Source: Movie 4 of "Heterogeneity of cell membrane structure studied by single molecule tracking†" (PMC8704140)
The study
The authors track single fluorescently labelled membrane proteins in cultured cells and heart tissue slices, using their movement as a probe of the local viscosity of the membrane.

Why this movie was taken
To follow a receptor carrying a genetically encoded tag on its intracellular side. A human umbilical vein endothelial cell (HUVEC) was transfected with the M2 muscarinic receptor fused to eGFP and imaged live by TIRF microscopy (fluorescence from close to the coverslip) at 33 frames per second, 23 °C, played in real time. Bright spots are eGFP-tagged receptors; colour in these frames appears to code brightness. eGFP bleaches during recording. The clock reads 0.012 s in the first frame and 15.95 s in the last; scale bar 5 µm. Single panel. The last frame is not raw video but a computed map of squares (about 4 × 4 µm), coloured by the mean lateral diffusion coefficient of receptors tracked there; black squares had too few tracks. No colour key is given.

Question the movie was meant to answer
How do individual receptors move on the cell surface, and how does their mobility compare between regions of the cell?

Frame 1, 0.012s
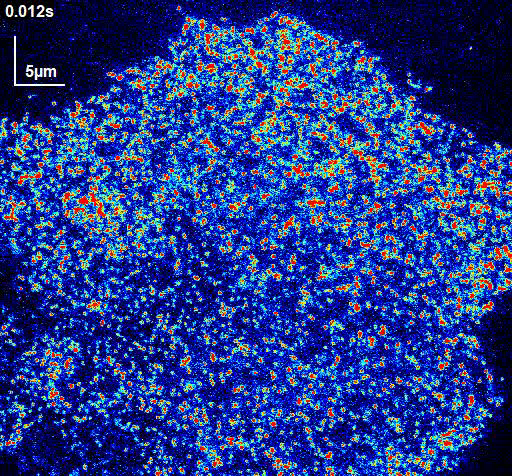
The basal plasma membrane of this endothelial cell is packed with M2 muscarinic receptors, spread almost to its irregular margin. M2 is a seven-helix receptor that, when acetylcholine binds, activates Gi/o proteins on the cytoplasmic face, where the eGFP also sits; transfection has placed it here as a tracer, and no agonist is mentioned. Each receptor is held in the bilayer by its helices but pushed about by thermal collisions with lipids, so it should wander laterally. Its speed depends on membrane viscosity and, as other work on membrane proteins suggests, on crowding, the cortical actin meshwork and binding partners. Tracking many receptors will show whether this drag differs across the cell.

At the start, little eGFP has bleached, and the receptors lie so densely that many spots merge. The brightest patches are probably several receptors within one diffraction-limited area, though oligomers, clusters or vesicles near the membrane could look the same. Receptors appear sparser in parts of the cell interior, either because fewer are there or because the membrane lifts from the glass, which dims TIRF signal. A short labelled strand just beyond the edge may be a thin protrusion or retraction fibre. One frame cannot yet reveal mobility.

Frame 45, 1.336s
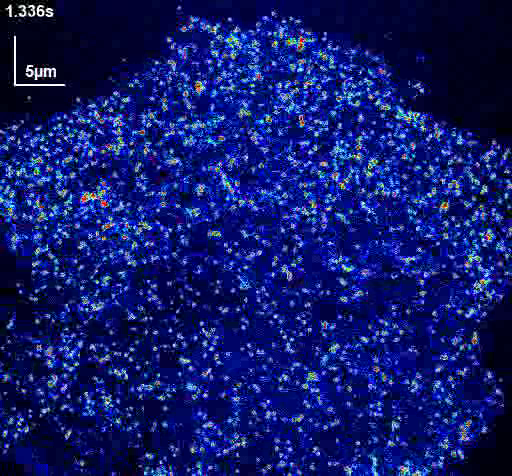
The receptors are probably still in the membrane, but many have gone dark as their eGFP bleaches. Signal falls across the whole basal surface within 1.3 s, fastest in the first half second, while the cell margin stays put. Endocytosis normally takes tens of seconds to minutes, and membrane lifting from the glass would probably dim one area rather than everywhere. Crowded patches thin into separate spots as neighbouring fluorophores go dark, which supports the earlier idea that many patches were overlapping receptors. Video compression also softens faint spots, so their number is unreliable.

The receptors still glowing remain denser toward the outer margin than in the interior. Most small spots change arrangement, as diffusion and bleaching would both produce. One bright group near the left side of the cell shrinks but holds its position, perhaps receptors trapped in a cluster or pit, or a vesicle beneath the membrane. At roughly 0.1 µm²/s, typical of such receptors elsewhere, a free receptor would wander about 0.7 µm in this time.

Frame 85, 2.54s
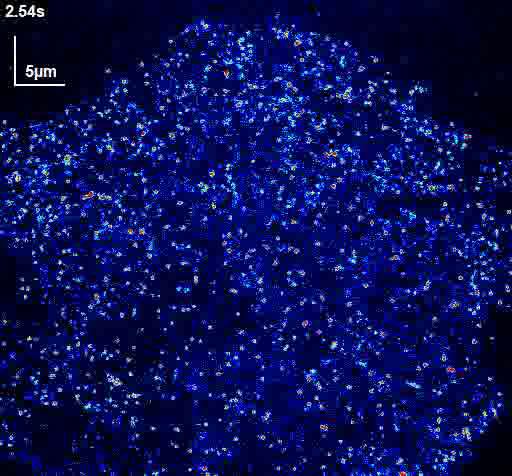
The receptor population is being thinned optically while the cell itself holds still: eGFP keeps bleaching across the whole basal membrane, more gradually than in the first half second, and the margin does not move. In the interior, most receptors still glowing now appear as separate spots, often 1 µm or more apart. At the assumed 0.1 µm²/s, a receptor would move only about 0.1 µm between recorded frames, so its path can be followed without confusing it with neighbours. The outer margin remains more crowded.

Most bright patches last only a few tenths of a second before fading or being replaced elsewhere. Receptors crossing paths, blinking or bleaching could all cause this, as could brief pairing; M2 receptors in heart muscle cells are mostly monomers that form reversible dimers [PMC3605596]. The bright group on the left shrinks to a remnant in nearly the same place, which favours several receptors held together, in a membrane cluster or a docked vesicle, over a chance encounter.

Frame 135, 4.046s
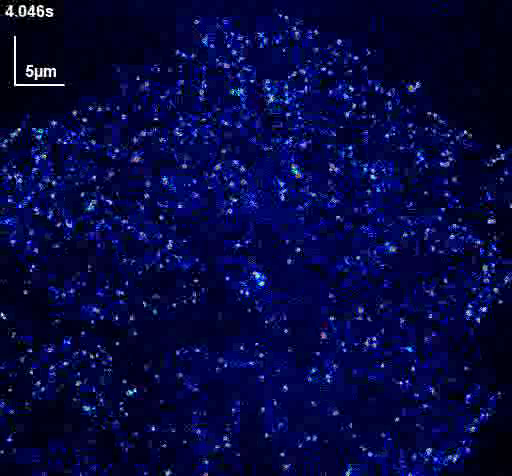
Bleaching continues to thin the visible receptors, gradually, across the whole basal membrane, while the cell margin stays still. Diffusion does little to refill the losses: at the assumed 0.1 µm²/s, unbleached receptors entering from the upper membrane since the start would typically have come only about 1.3 µm inward. The denser upper and side zones are many micrometres wide, so they more likely reflect where receptors or close membrane contacts already were.

The bright group on the left keeps a few distinct spots, which shift about 1 µm but stay within the same small area. Receptors held loosely in one region would look like this, though new arrivals are possible. Near the cell's middle, a patch 1–2 µm across persists throughout and fades more slowly than the membrane around it, so it comes to shine about twice as brightly as its surroundings. It may mark a receptor-rich compartment just beneath the membrane, where weaker illumination or restocking from the cytoplasm would slow the loss, or receptors confined at the surface. Slow diffusion alone would not necessarily erase so broad a patch in 1.5 s, so its persistence does not prove trapping.

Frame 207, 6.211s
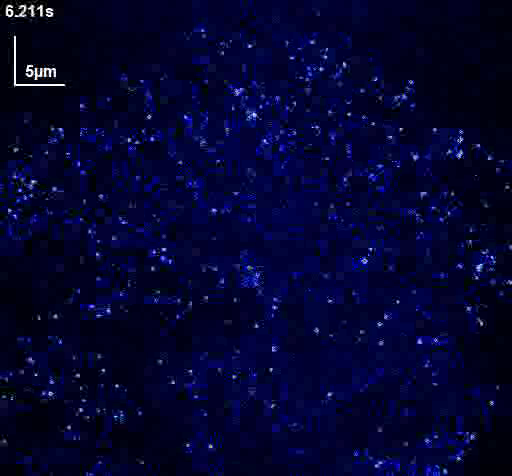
Bleaching has thinned the glowing receptors enough for single ones to be followed, and they diffuse. Several hundred isolated spots followed between 4.3 and 6.2 s spread at about 0.15 µm²/s on average, and their mean squared displacement grows in proportion to time from 0.03 to 0.7 s. That is free wandering in a fluid membrane, with no overall sign of caging or transport, and it is close to the 0.11–0.17 µm²/s reported for M2 in cultured cells [PMC3605596]. A receptor followed for one second would wander about 0.8 µm, so it usually reports on the membrane within one 4 µm region.

The cell has not visibly moved. The margin looks broken, but its remaining spots still reach the earlier outline, so the cell has lost edge markers without retracting. Upper and side zones stay about two to three times richer than the lower interior, so mixing across the cell is far slower than this recording.

The bright group on the left dissolves by about 5.4 s. The patch near the cell's middle is brightest at about 4.2–4.5 s and then dims, but spots still flicker in it at 6 s and it stays about twice as bright as its surroundings. That slightly favours a compartment just beneath the membrane, perhaps endosomal or Golgi, though unresolved surface receptors remain possible.

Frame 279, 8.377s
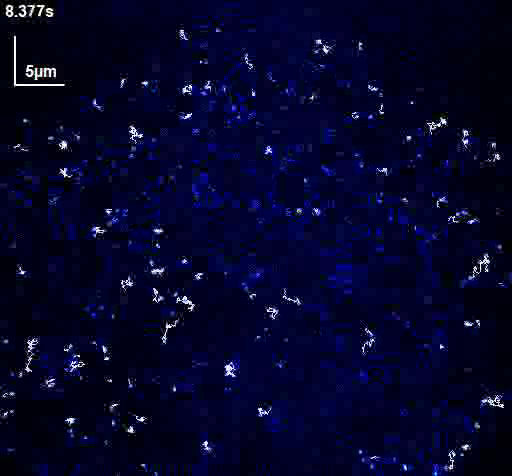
Individual receptors wander through the basal membrane along crooked, doubling-back paths, as expected for molecules jostled by lipids rather than carried along filaments. These paths are computed track lines switched on at 8.38 s, so their sudden brightness is not recovered fluorescence. Most span roughly 0.5–1.5 µm, and only two or three reach 2.5–3 µm. Isolated receptors followed from 6.2 to 8.3 s still spread at about 0.14 µm²/s with no preferred direction from step to step, so such spans fit tracks lasting about one to a few seconds.

Compact and extended tracks occur in the same parts of the cell. The compact ones may reflect confinement by cortical actin or binding partners, but chance and short tracking times could produce the same mix. Tracks are sparse in the upper interior, where dim signal remains, perhaps because few receptors there could be followed cleanly; that does not mean they are immobile.

Until the tracks appear, bleaching continues slowly within an unchanged outline. The central patch fades to a faint haze, so its nature stays unresolved.

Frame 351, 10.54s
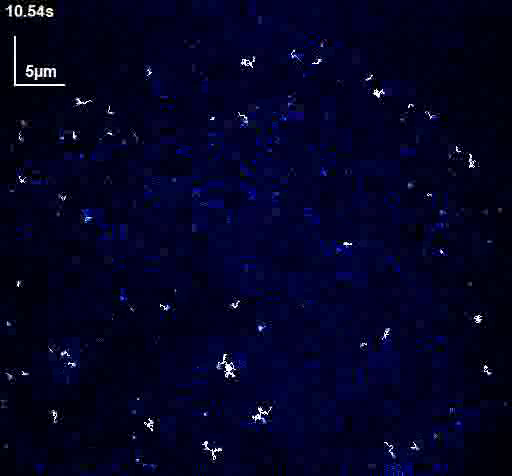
Single receptors go on exploring the basal membrane by random walk, and the paths now show how that exploration builds up with time. Three in the lower part of the cell lengthen in place over more than 2 s, their spans growing from about 0.9–1.4 µm to 2.0–2.4 µm. That is roughly what diffusion at 0.1–0.15 µm²/s predicts, and none heads steadily in one direction as motor transport would. One stays compact until about 9.5 s and then extends to one side, which could be escape from a corral of cortical actin, but an unconfined walk can do this too. A compact track may therefore simply be young.

Other tracks vanish whole, including a group in the left interior by 10.5 s, and new short ones appear, but fewer, so the number on display falls to about half. Bleaching is the likeliest reason, though blinking or a lost identification would also end a track. Those near the margin still follow the old outline, so the cell remains spread. Regional mobility cannot yet be compared from so few survivors.

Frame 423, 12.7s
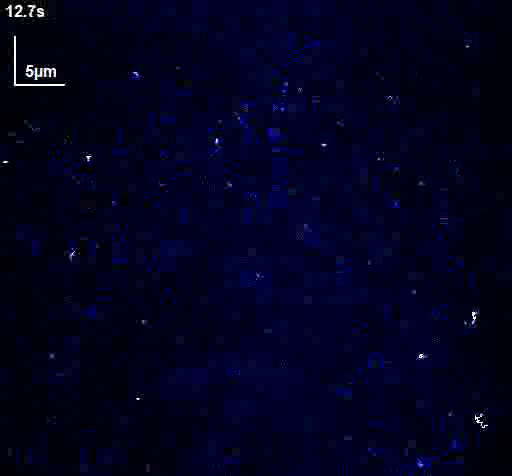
Single receptors keep wandering locally, but fewer stay bright long enough to leave a path. Near the right margin toward the bottom, one receptor grows from a spot at about 11.5 s to a kinked track about 1.6 µm across at 12.7 s. In the upper interior, another track widens to about 1.7 µm within 1.2 s and then vanishes by 12.3 s. Neither advances steadily, so both still look diffusive, at about the 0.15 µm²/s of the earlier receptors.

The long tracks in the lower interior end one by one between 11.1 and 12 s. Bleaching of single eGFPs is the likeliest cause, since each molecule goes dark at a random moment. At one right-margin site, a track ends and another starts about a quarter of a second later, which could be a blink or a second receptor arriving. At lower left, one spot that appeared at 10.3 s does not move at all.

With so few markers, the upper right outline is no longer traced, but nothing shows retraction. A regional comparison must pool tracks from the whole recording.

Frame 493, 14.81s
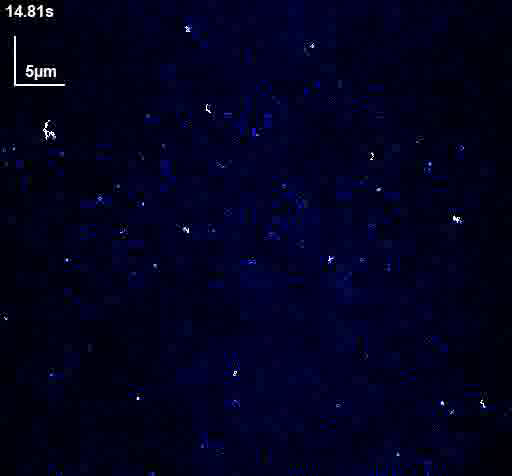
Receptors in the same membrane now leave paths of very different extent. Near the upper left margin, one receptor has a short path at 13.0 s, covers about 0.8 µm by 13.4 s and then runs to about 2 µm, nearly straight, by 13.8 s. At 0.15 µm²/s a receptor would usually move about 0.5 µm in those last 0.4 s. It then doubles back and spreads sideways until 14.8 s without going much farther, which argues against steady motor transport. A locally more fluid or less crowded membrane could explain the burst, as could a rare chance step or the tracking software joining two receptors into one path.

On the right margin, another path stays within about 0.8 µm for 1.4 s, compatible with slow diffusion or confinement. The spot at lower left has now held still, to within about 0.1 µm, for 4.5 s, when a diffusing receptor would have wandered over 1.5 µm. An equally fixed, blinking spot lies beyond the cell edge, so this may be fluorescence stuck to the glass rather than an anchored receptor.

Most other tracks end within a second as new short ones start, so blinking or fresh arrivals partly offset bleaching. These few paths do not establish a regional difference.

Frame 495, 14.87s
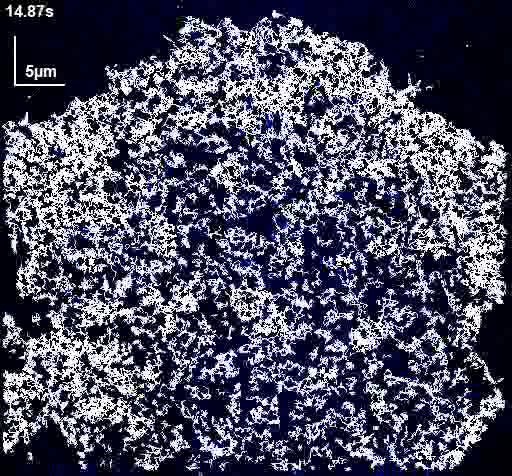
Pooled together, the receptor paths show that M2 receptors have sampled almost the whole basal membrane. The sudden fill within 0.03 s is accumulated tracking data, since neither movement nor fluorescence recovery could cover the cell that fast. The paths form a dense mesh of short, crooked walks that ends at an irregular cell border, as expected for receptors held in the bilayer. A small spur past the upper right margin probably marks receptors on a thin protrusion or retraction fibre.

Paths are densest in much of the outer zone and leave more gaps in the interior, matching the early receptor distribution. Gaps 1–2 µm wide may be membrane lifted off the glass, zones receptors rarely enter, or undersampling. Path density reflects mostly how many receptors were trackable, not how fast they moved; mobility needs displacement against time.

The sparse tracks in the upper interior at 8.4 s were largely a momentary shortage, because most of that membrane is now covered.

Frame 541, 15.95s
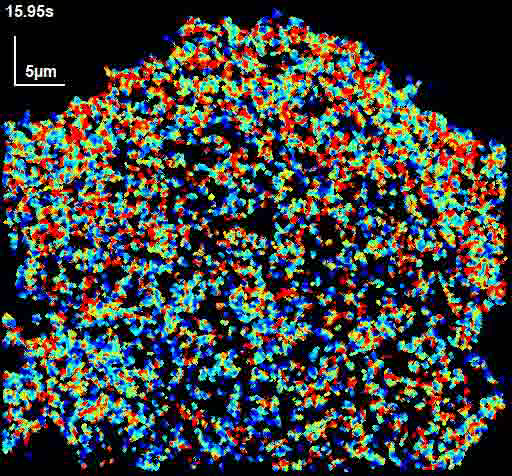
The receptors have not visibly done anything new. Their pooled tracks stay unchanged until the clock stops at 15.95 s and are then recoloured by a computed value, so this is a change of readout rather than of the cell. The patches are only about 0.5–1.5 µm across, far finer than 4 µm squares, so this is not the regional map described. The value most probably reports mobility: receptors that ranged farther for their time in the earlier paths carry values toward one end of the scale, the conventional high end.

Contrasting patches sit side by side almost everywhere, so receptors differ as much between neighbouring spots as across the cell. Cortical actin, crowding or binding could do that, but so could chance, because short random walks give scattered estimates. At 0.15 µm²/s, a receptor crosses 1 µm in about 1.7 s, so free receptors would often pass between patches.

A regional lean underlies this mosaic. The fast end makes up about a third of the tracked membrane in the upper zone but about a sixth in the lower interior, where the slow end is commoner. Tracks are also densest in the upper zone, where crowded receptors are easier to mislink, so a regional viscosity difference remains unproven.

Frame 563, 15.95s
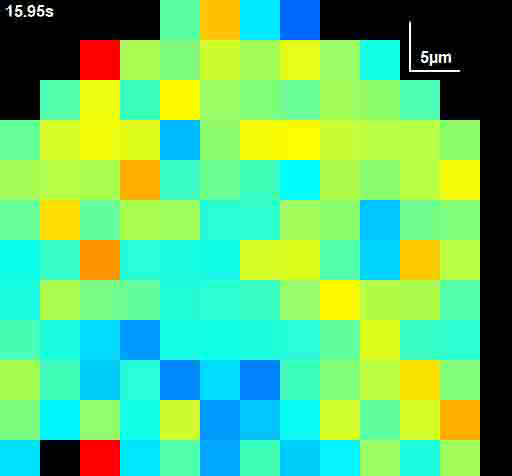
Averaged over 4 µm squares, the M2 receptors share broadly similar mobility across most of the basal membrane, with a modest regional trend. The clock has not advanced, so this is pooling, not a response of the cell. Most squares take middle values, and fine-scale contrasts largely average out, consistent with much of them being random-walk scatter. The upper and right zones lean toward the fast end, while a group of squares in the lower interior leans toward the slow end. Neighbouring squares resemble each other more than random shuffling would give, so the trend is not pure noise.

Lower-interior receptors are therefore probably slower, perhaps because of a more viscous bilayer, denser cortical actin or more binding partners. Mislinking crowded receptors could also inflate apparent mobility in the upper zone: isolated receptors followed at 4.3–8.3 s, when crowding had thinned, averaged about 0.16 µm²/s in the upper part and 0.14 in the lower interior, equal within error. At 0.15 µm²/s, crossing 4 µm takes nearly 30 s, so a real difference could persist.

The two fastest squares lie at the border, where few tracks probably make the averages noisy. Without a key or errors, a viscosity difference remains unproven.

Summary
M2 receptors float in the endothelial cell's basal membrane, held by their helices and jostled by lipids, so each should explore by random walk. At 0.012 s, receptors crowd the membrane, more densely in the upper and side zones than in the lower interior. Their eGFP fades everywhere within 1.3 s, fastest in the first half second, then more gradually. The margin stays put while it can be traced, so bleaching explains this better than retraction or endocytosis. By 4–6 s many receptors glow separately enough to follow, and they spread at about 0.15 µm²/s.

From 8.38 s, overlaid tracks show crooked, doubling-back paths, mostly 0.5–1.5 µm long. Three lengthen in the lower interior through 10.5 s; fewer remain by 14.8 s, probably because single eGFPs bleach. Pooled tracks cover almost the whole basal membrane at 14.87 s. The analysis at 15.95 s colours them by what is probably mobility, then averages them into a diffusion map, mostly of middle values. The cell shows no visible response; the readout changes.

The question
The movie answers partly. Receptors move by local, irregular wandering without sustained direction. Between 4.3 and 8.3 s, isolated ones average about 0.15 µm²/s, and their mean squared displacement grows in proportion to time from 0.03 to 0.7 s, as free diffusion predicts. This is close to M2 in other cultured cells, 0.11–0.17 µm²/s [PMC3605596]. Some receptors stay compact while others spread, but chance and track length may explain much of this.

The last frame (15.95 s) addresses regions. Most squares are similar, while a lower-interior group leans slow and the upper and right zones lean fast, more consistently than chance would give. Tracks that ranged farther for their time support reading the scale this way. However, isolated receptors followed after crowding thinned differ little, about 0.16 µm²/s in the upper part and 0.14 in the lower interior, within error. Without a key, track counts or errors, neither the size of the difference nor its cause, viscosity included, can be established.

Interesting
The three growing tracks at 10.54 s lie in squares leaning slow. Slow receptors are apparently not just easier to follow, since duration is unrelated to mapped mobility among 134 later tracks. Local membrane may hold receptors back there, or crowding elsewhere may inflate apparent speed. Confidence is low. Recompute the map from sparse late frames only, then disrupt cortical actin and track an inert lipid probe.

The upper and side zones start receptor-rich; the upper and left parts stay two to three times richer than the lower interior through about 8 s. Closer membrane contact or preferential receptor delivery could cause this. The pattern is clear, its cause uncertain. Image a uniform membrane dye alongside, and map membrane height by interference reflection.

A patch near the cell's middle fades more slowly than its surroundings, staying about twice as bright from 3.4 to 7.2 s; a bright group on the left keeps distinct spots until about 5 s. Both could be receptors in vesicles, endosomes or surface clusters. Persistence is fairly sure, identity is not. Test with endosomal, Golgi and clathrin markers, varied TIRF depth, and a surface-only label.

